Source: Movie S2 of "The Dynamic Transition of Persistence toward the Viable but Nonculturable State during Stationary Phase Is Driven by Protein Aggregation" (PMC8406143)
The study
The authors grow E. coli into stationary phase and use plating, flow cytometry and single-cell microscopy to study persistence (surviving an antibiotic and being able to grow again afterwards), the viable but nonculturable state, and protein aggregation.

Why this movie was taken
To follow individual cells after antibiotic treatment. E. coli BW25113 carrying ibpA-msfGFP, otherwise wild type, were grown for 24 h in LB, treated with ofloxacin (5 µg/ml, 5 h) to kill antibiotic-sensitive cells, washed, and placed on an agarose pad of fresh LB at 37°C. IbpA is a chaperone that localizes to protein aggregates, so green foci report aggregates; aggregates can also be scored as phase-bright structures inside cells. Three panels show the same field: left, merge; middle, IbpA-msfGFP fluorescence (green); right, phase contrast. The printed clock runs from 0 to 7 hours, over about 30 frames. Scale bar 2 µm.

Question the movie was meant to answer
Which cells, if any, resume growth and division on fresh medium after the antibiotic, and how do the green and phase-contrast signals in each cell relate to what that cell does?

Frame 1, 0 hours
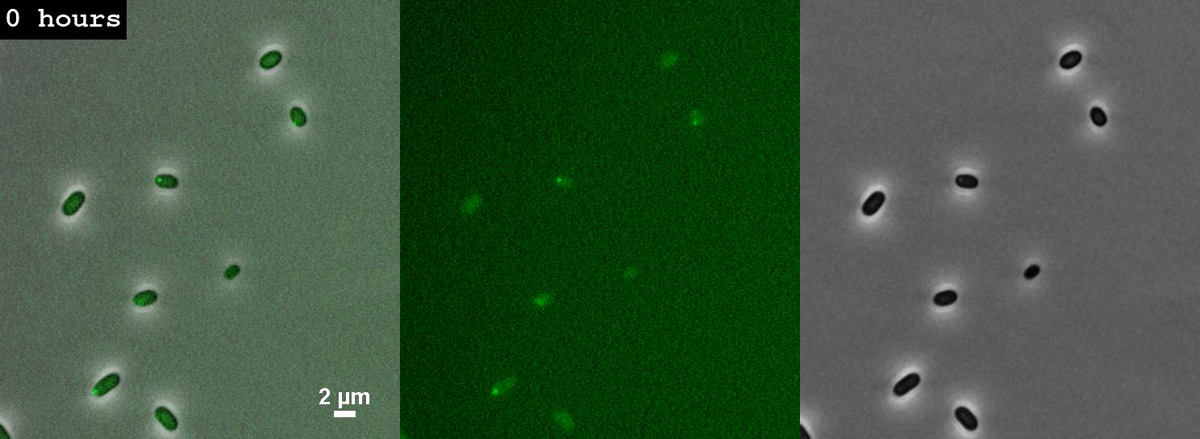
These are *E. coli* cells that stopped dividing as nutrients ran out over 24 h in LB, then spent 5 h in ofloxacin. Ofloxacin traps gyrase and topoisomerase IV on cut DNA; in other work, starved cells often look unharmed in the drug, and their fate is settled when growth restarts and the breaks must be repaired. Starvation also lowers ATP, which probably weakens chaperone-driven disaggregation, so misfolded proteins collect. IbpA, a small heat-shock protein, coats these aggregates, and DnaK with ClpB can later dissolve them. Fresh LB at 37°C now tests which cells can rebuild metabolism, repair DNA and divide, and whether their aggregate load relates to that outcome.

At this moment the cells are arrested but structurally intact. All are short, stubby and uniformly phase-dark, as expected of stationary-phase cells that have kept their dense cytoplasm, with no lysis or filaments. They already differ inside: about four carry a compact IbpA-msfGFP focus, mostly near a pole, where the nucleoid leaves room, while the others show only dim, diffuse IbpA. One focus coincides with a small phase-bright spot, supporting a dense aggregate. Intact shape cannot distinguish dead, dormant and persister cells; only regrowth will.

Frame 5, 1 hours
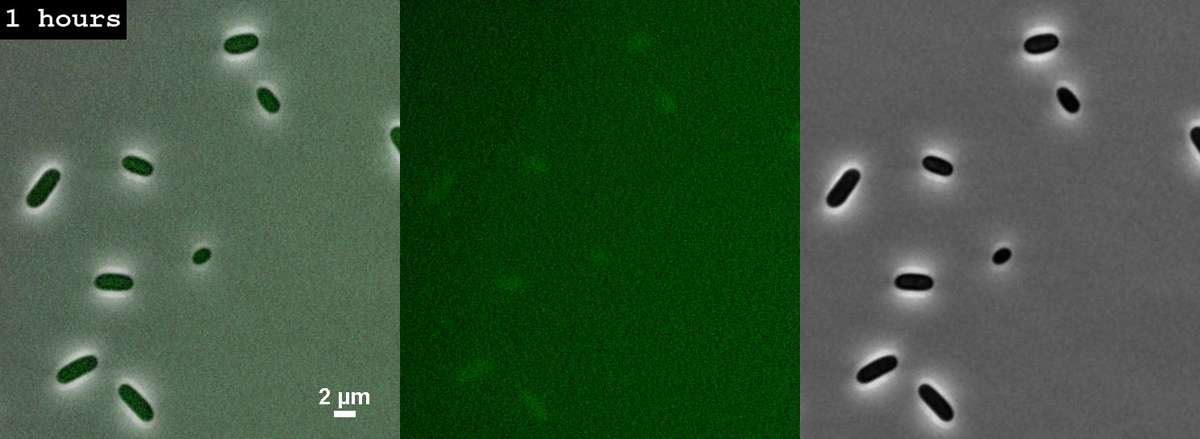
Most cells have left starvation arrest and resumed building mass and cell wall, growing mainly along their long axis to roughly 1.4-1.7 times their starting length, with no septum yet. Fresh LB therefore restarts metabolism even after ofloxacin. This does not yet mark survivors: in other work, quinolone-damaged cells also elongate, because the SOS inhibitor SulA blocks FtsZ while DNA breaks are being repaired. Two short cells grow more slowly, the smallest by only about 15% in length, so it is waking sluggishly rather than wholly dormant.

IbpA foci fade early, with the brightest polar one outlasting the others, and none is distinct by 1 hour. Renewed ATP probably lets DnaK and ClpB dissolve aggregates and release IbpA. Yet diffuse signal also drops by more than half in the slowest cell, so growth dilution cannot explain it all and photobleaching probably contributes. Loss of the small phase-bright spot favours real dissolution, though a focus change could hide it. Cells that began with foci are elongating too, so these aggregates did not prevent restart.

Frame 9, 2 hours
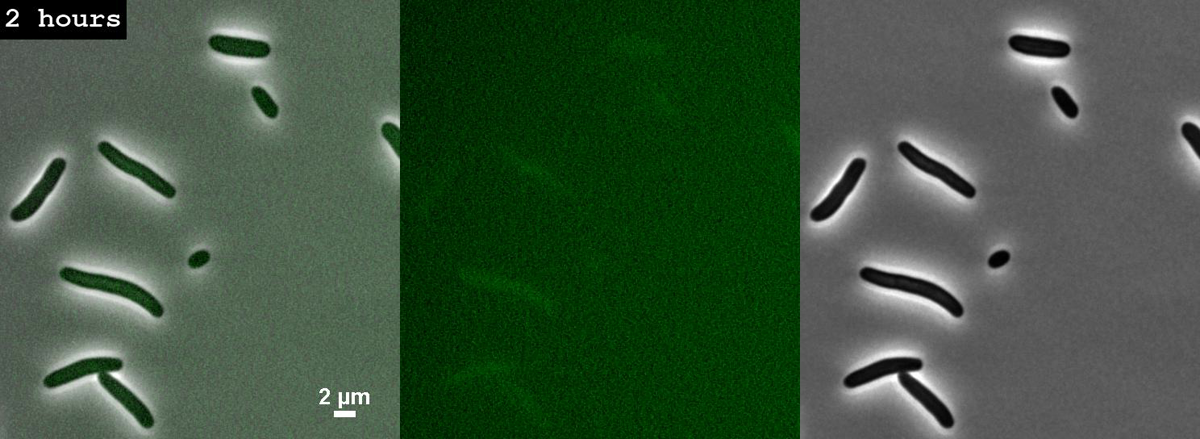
The cells are now filamenting: they make cytoplasm and side wall without dividing. The two fastest grow nearly threefold in this hour, to roughly 9 and 12 µm, while several neighbours reach only about 1.5-1.8-fold, yet no septum appears in any of them. At these lengths, a block to division is more likely than simple lag. Probably, restarted replication and repair expose ofloxacin-induced breaks, so RecA triggers SOS and SulA stops FtsZ rings forming; in other work, ofloxacin persisters from stationary phase also filament with SOS on before recovering (PMC13592689). The two longest cells started no longer than their neighbours, so the spread probably reflects different wake-up times or growth rates.

All cells stay phase-dark, so envelopes are holding, but filaments may still either repair and divide or die. Two short cells lag behind: both lengthen, the smallest by only about 15%, so it is growing slowly rather than arrested.

IbpA stays faint and diffuse along the filaments, with no stable focus, so elongation brings no detectable new aggregation. The slow cells also lack a clear focus, so visible aggregates do not explain their lag now.

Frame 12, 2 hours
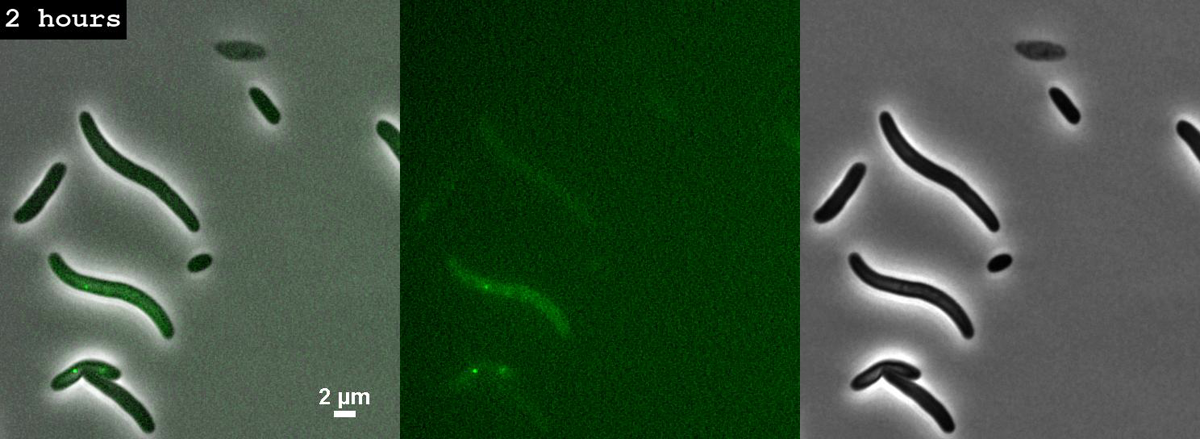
The cells' fates are now diverging. The cell farthest from the filaments suddenly loses its dark phase contrast and faint IbpA signal, leaving a grey ghost: its envelope has failed and cytoplasm has leaked out. It had restarted growth, so waking was not survival. Unrepaired DNA breaks are a probable root cause, though the movie cannot show them.

At about the same time three neighbours stop growing. The second filament lengthens to about 16 µm, then stalls as its interior pales, its diffuse IbpA more than doubles and a focus forms. The bent cell shrinks slightly and turns pale inside while gaining two bright foci. The thick short cell beside the filaments also stops lengthening and begins to shorten, without a bright focus. Renewed aggregation in two of them suggests proteotoxic stress or energy loss; in other work, the SOS-induced membrane toxin TisB depletes ATP and causes aggregates after DNA damage (PMC11575346), a possible but untested route here. Aggregation may thus be a consequence of failing rather than its cause.

Only the longest filament keeps going, nearly doubling to about 17 µm, still without a septum or IbpA foci. The smallest cell continues its slow growth.

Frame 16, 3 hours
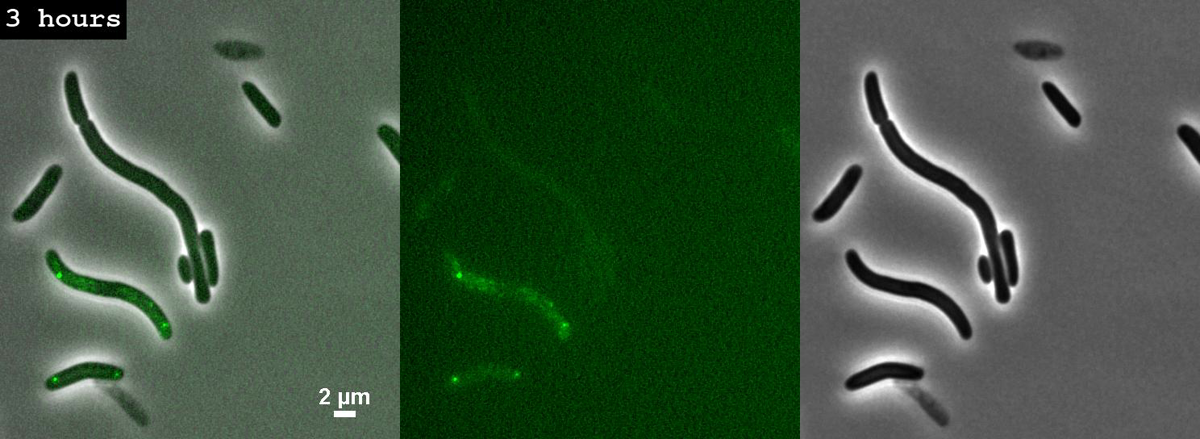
The longest filament now behaves as a survivor: it has restored division while still growing. Its total cell length nearly doubles, and it cuts off a daughter of about 5 µm near one pole, then constricts clearly near the other. SulA has probably fallen as repair finished, letting FtsZ rings form where intact nucleoids have separated. Its IbpA stays dim and without foci.

The stalled filament does not lengthen, and its diffuse IbpA gathers into many foci, strongest toward its ends, so aggregation accompanies arrest here. The bent cell also barely grows and keeps foci, now near its poles. Both regain dark phase contrast, so the earlier pale interior was not a reliable sign of imminent death. Instead the focus-free filament touching the bent cell lyses, so lysis needs no visible aggregates. The thick short cell stays arrested.

One short cell elongates about 20%. The smallest, after its slow growth so far, hardly lengthens while the surviving filament pushes it aside.

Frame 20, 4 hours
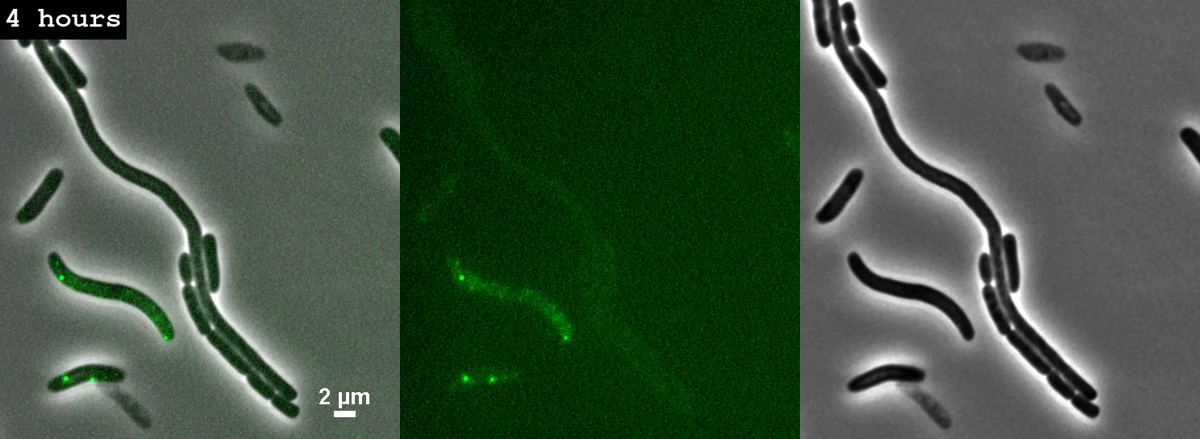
The surviving filament now founds a lineage, but not from its first daughter. The daughter cut off earlier stays about 5.3 µm long and undivided while its parent grows past it. At the opposite pole the constriction completes, and that end daughter slides back beside the parent, also without lengthening. In other work, fluoroquinolone filaments give mixed viable and nonviable offspring through repair and segregation errors (PMC12787295), so these first end daughters probably inherited damaged or incomplete DNA.

Later end daughters do multiply. A new septum forms behind the first lost pole, and its product soon becomes about four cells, roughly 3-5 µm long, which slide back beside their still-elongating parent. The visible middle stays unseptated at roughly 45 µm, so division probably resumes first near the ends, where separated chromosomes become available. IbpA stays dim throughout the lineage.

Away from it, another short cell, still lengthening slowly to about 6 µm, abruptly turns grey late in the interval, losing its cytoplasm. Its focus at 0 h had long faded and no new one preceded lysis, so slow growth gives no lasting safety.

The IbpA-rich filament and bent cell remain phase-dark but do not grow. The bent cell's outer focus shifts inward, or dissolves and reforms, so position alone predicts little. The smallest cell stays undivided.

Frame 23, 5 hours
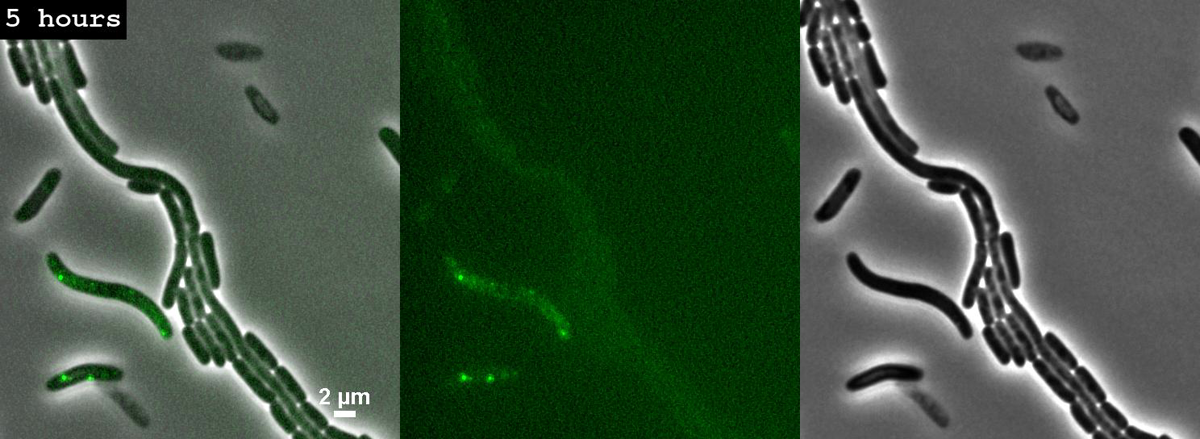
The surviving filament now divides through its middle. A kink marks the site early in the interval, the cell soon breaks there, and continued growth slides the two halves past each other. Division therefore no longer stays near the ends, probably because enough repaired chromosomes have separated for FtsZ rings to form deep inside the filament.

The halves differ: one stays phase-dark and growing, while the other pales soon after separation and its free end stops advancing. It may be failing, perhaps from an incomplete septum or residual damage, though growing out of focus could mimic the paleness. If so, not every part of a surviving filament is viable.

The later end daughters keep multiplying as mostly short, regular cells with dim IbpA, showing that division has largely normalized in them. The first daughter from each pole lies dark and unchanged beside the ribbon, so viability was unevenly shared among the filament's products.

The IbpA-rich filament and bent cell keep their foci and do not grow. The smallest cell is pushed along undivided, and the grey ghosts stay unchanged.

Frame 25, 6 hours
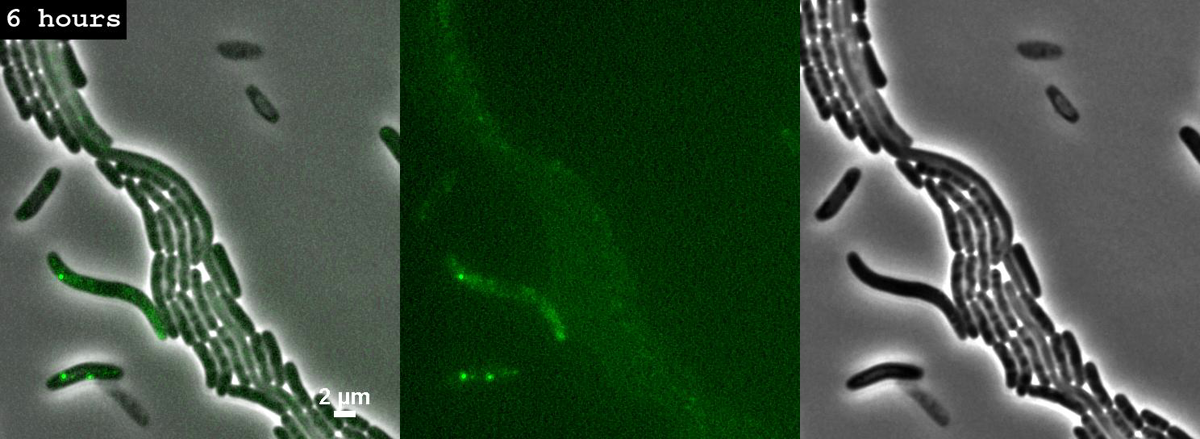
The surviving lineage now multiplies almost normally. Along the phase-dark half of the old filament, one or two files of cells become about five as daughters elongate, divide and slide alongside each other, bowing the growing ribbon outward. Most are short, though one cell of over 10 µm remains at the outer edge. Division has thus largely caught up with growth, probably because SOS has subsided and most daughters inherit intact chromosomes.

The pale filament half takes no part: its free end stays put while neighbours grow past, and small IbpA foci appear along it. It keeps diffuse IbpA, unlike the ghosts, so it has not emptied outright. Pale interior, arrest and new foci together repeat what the IbpA-rich filament showed, suggesting that this half is failing too, although crowding also lightens the cells around it. Weak specks line the long outer cell as well.

The IbpA-rich filament, now touched by the lineage, and the bent cell keep their foci without growing. The smallest cell is pushed along undivided. The thick, dark cell flanking the ribbon, which is the first daughter the filament shed, is still about 5.3 µm long without a clear focus, so arrest again does not require visible aggregates.

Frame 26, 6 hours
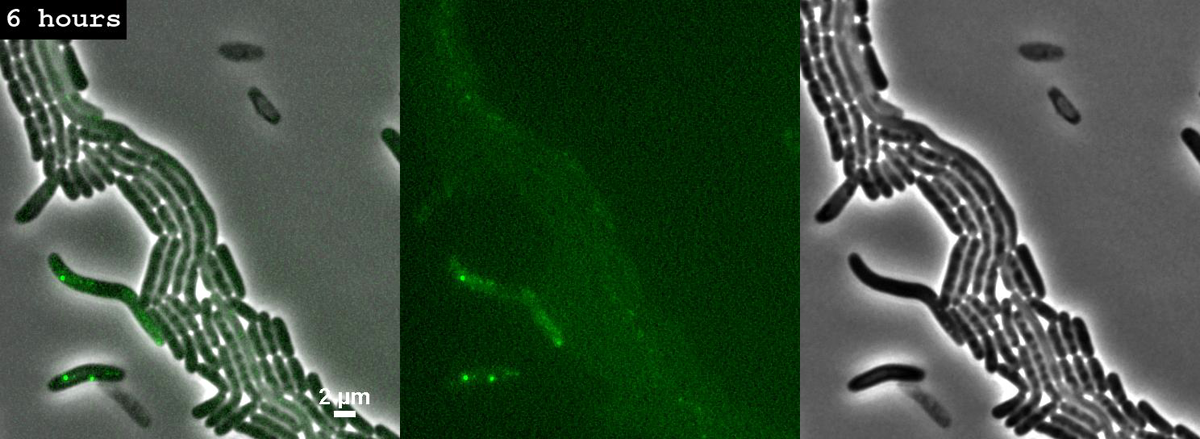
The surviving lineage keeps filling the gaps between its own branches. The narrow waist that joined two groups through a few cells is now several files wide, and a fan of short daughters, mostly about 3-4 µm, splays sideways from it. Cells growing end to end in confined files probably build up compression, so the files buckle and their ends turn outward. The long cell at the outer edge lengthens without a clear septum, so recovery of division is still uneven.

Many dividing cells show alternating dark and pale stretches, perhaps cytoplasm and nucleoids, so a pale stretch alone does not mean cytoplasm loss. The pale filament half is different: it bends into a flattened strip with weak IbpA foci still on it, as expected of a cell that has lost turgor.

The IbpA-rich filament gains no length, but the advancing lineage bends its contacted end, showing passive displacement. Both it and the bent cell keep their foci. The flanking first daughter and the thick short cell now reached by the fan remain undivided without bright foci, though the latter carries weak IbpA near its poles, while the ghosts stay inert. Persistent bright aggregates therefore accompany some arrests, not all.

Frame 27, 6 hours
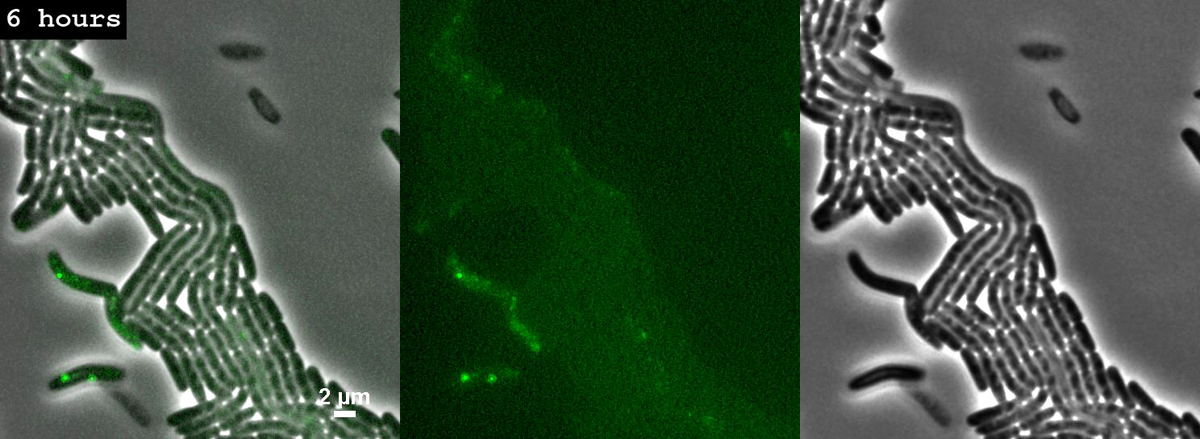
The surviving lineage now grows faster than its surroundings give way, so compression along its files is released by buckling. The gently bowed ribbon folds into a zigzag as cells elongate end to end, and more short daughters fill the spaces between branches. The long outer cell is thrown into a wave, looks greyer than its relatives and carries a row of weak IbpA specks; with no clear septum, it may be failing rather than merely lagging. The pale filament half crumples further, its weak foci moving with it. Among the dividing cells IbpA is mostly diffuse and dim, but one compact speck, roughly a third as strong as the bent cell's foci, now stands out.

The advancing files press into the IbpA-rich filament and bend its contacted half sharply, while its free end stays put. Its length barely changes, it remains phase-dark and its foci persist, so its envelope withstands this bending without obvious lysis, though that does not prove it is alive. The untouched bent cell also keeps two foci and does not grow. The flanking first daughter is carried along at the same length without a bright focus, and the ghosts stay unchanged.

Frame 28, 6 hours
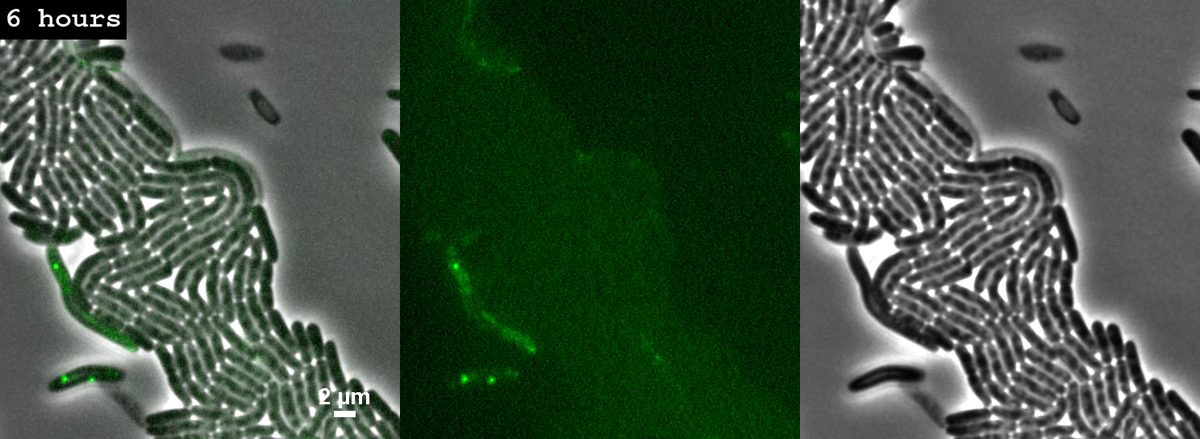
The surviving lineage keeps elongating and dividing, and its compressed files collapse from a zigzag into a tight hairpin. New short daughters fill the inner folds, nearly closing the gap between the branches, so buckling turns end-to-end growth into a broader, two-dimensional colony.

The long outer cell probably fails here. A continuous pale band now follows the colony edge where it lay, while the relatives just inside stay dark and show clear division boundaries. Lysis under a late, unresolved division block fits best, although being squeezed out of focus could mimic it. Weak IbpA specks lined this cell beforehand and one remains on the pale band, so mild aggregation preceded the failure, but no strong focus did.

The IbpA-rich filament is pushed flush against the colony and its sharp bend relaxes into a smooth curve, so the bend was largely elastic rather than permanent wall remodelling. It keeps its foci at about the same length. The bent cell likewise keeps its foci, and the flanking first daughter still does not grow.

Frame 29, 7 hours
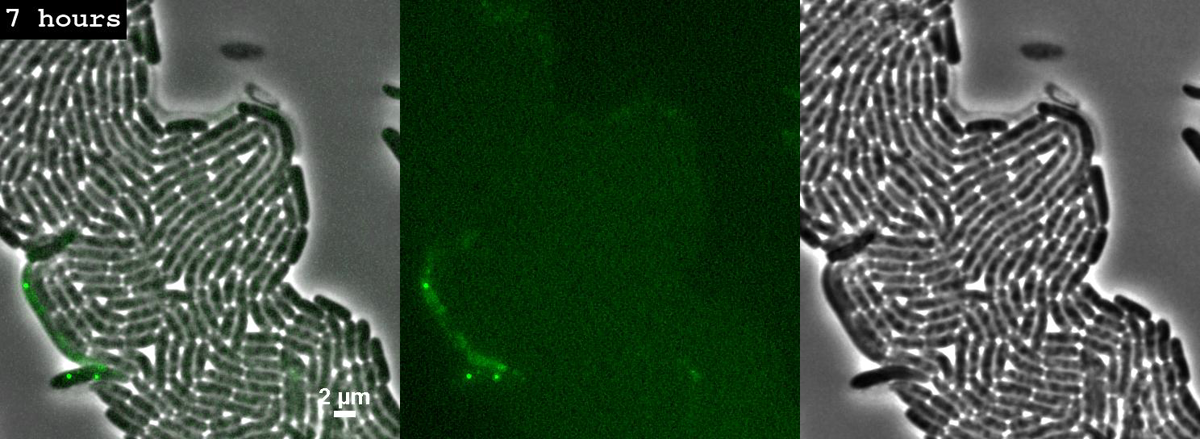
The surviving lineage now merges its branches into an almost continuous sheet, closing most of the large gaps. Daughters elongate and divide in locally aligned patches meeting at sharp angles, as expected when rod-shaped cells grow under mutual confinement. Regular boundaries between mostly short cells show sustained division, so this survivor has restored proliferation.

Along the colony edge only a thin pale outline of the failed long cell remains, supporting lysis. The thin envelope now at the hairpin tip is most likely the nearby ghost of the short cell that lysed earlier: it has about the same length and lies about 1 µm from its former place, so the advancing tip has probably pushed and crumpled it.

The lineage pushes the IbpA-rich filament sideways against the bent cell. Neither clearly lengthens and both keep their foci. The bent cell stays phase-dark, while the filament looks paler and mottled, as crowded cells do here; they could be dead or dormant. The compact IbpA spot travels on with the dividing cells, so it is probably a real small aggregate. Persistent bright foci mark two arrested cells here, but other cells stopped or lysed without them, so association does not establish cause.

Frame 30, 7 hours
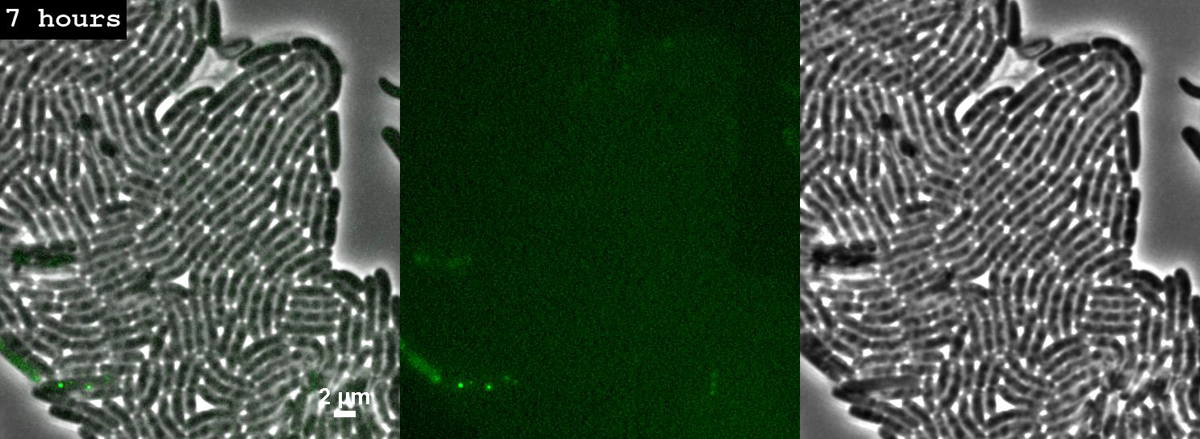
The surviving lineage keeps proliferating and expands outward as one sheet: the hairpin tip advances roughly 7 µm, and the branches close in on the remaining pocket, where they press against ghost material. At the free edge, what appears to be the same short cell lengthens about 1.5-fold and gains a mid-cell constriction, so growth and division are again coupled. Just beside it the filament's first shed daughter is still about 5.4 µm long and undivided, hours after separating, so arrest and proliferation persist side by side among sisters. Two compact, very dark bodies now stand out among the paler cells. They could be cells tipped upright by lateral compression, an early step toward a second layer, or the small arrested cell caught in the sheet.

The IbpA-rich filament is pushed partly out of view, while the bent cell is displaced only slightly and retains two foci without growing. The thick short cell that stopped growing at about 2 h is now enclosed by the sheet, and weak IbpA signal lies along it, so its arrest was not free of aggregates. The faint spot among dividing cells persists as a short row, probably real IbpA; a small aggregate load therefore seems compatible with proliferation.

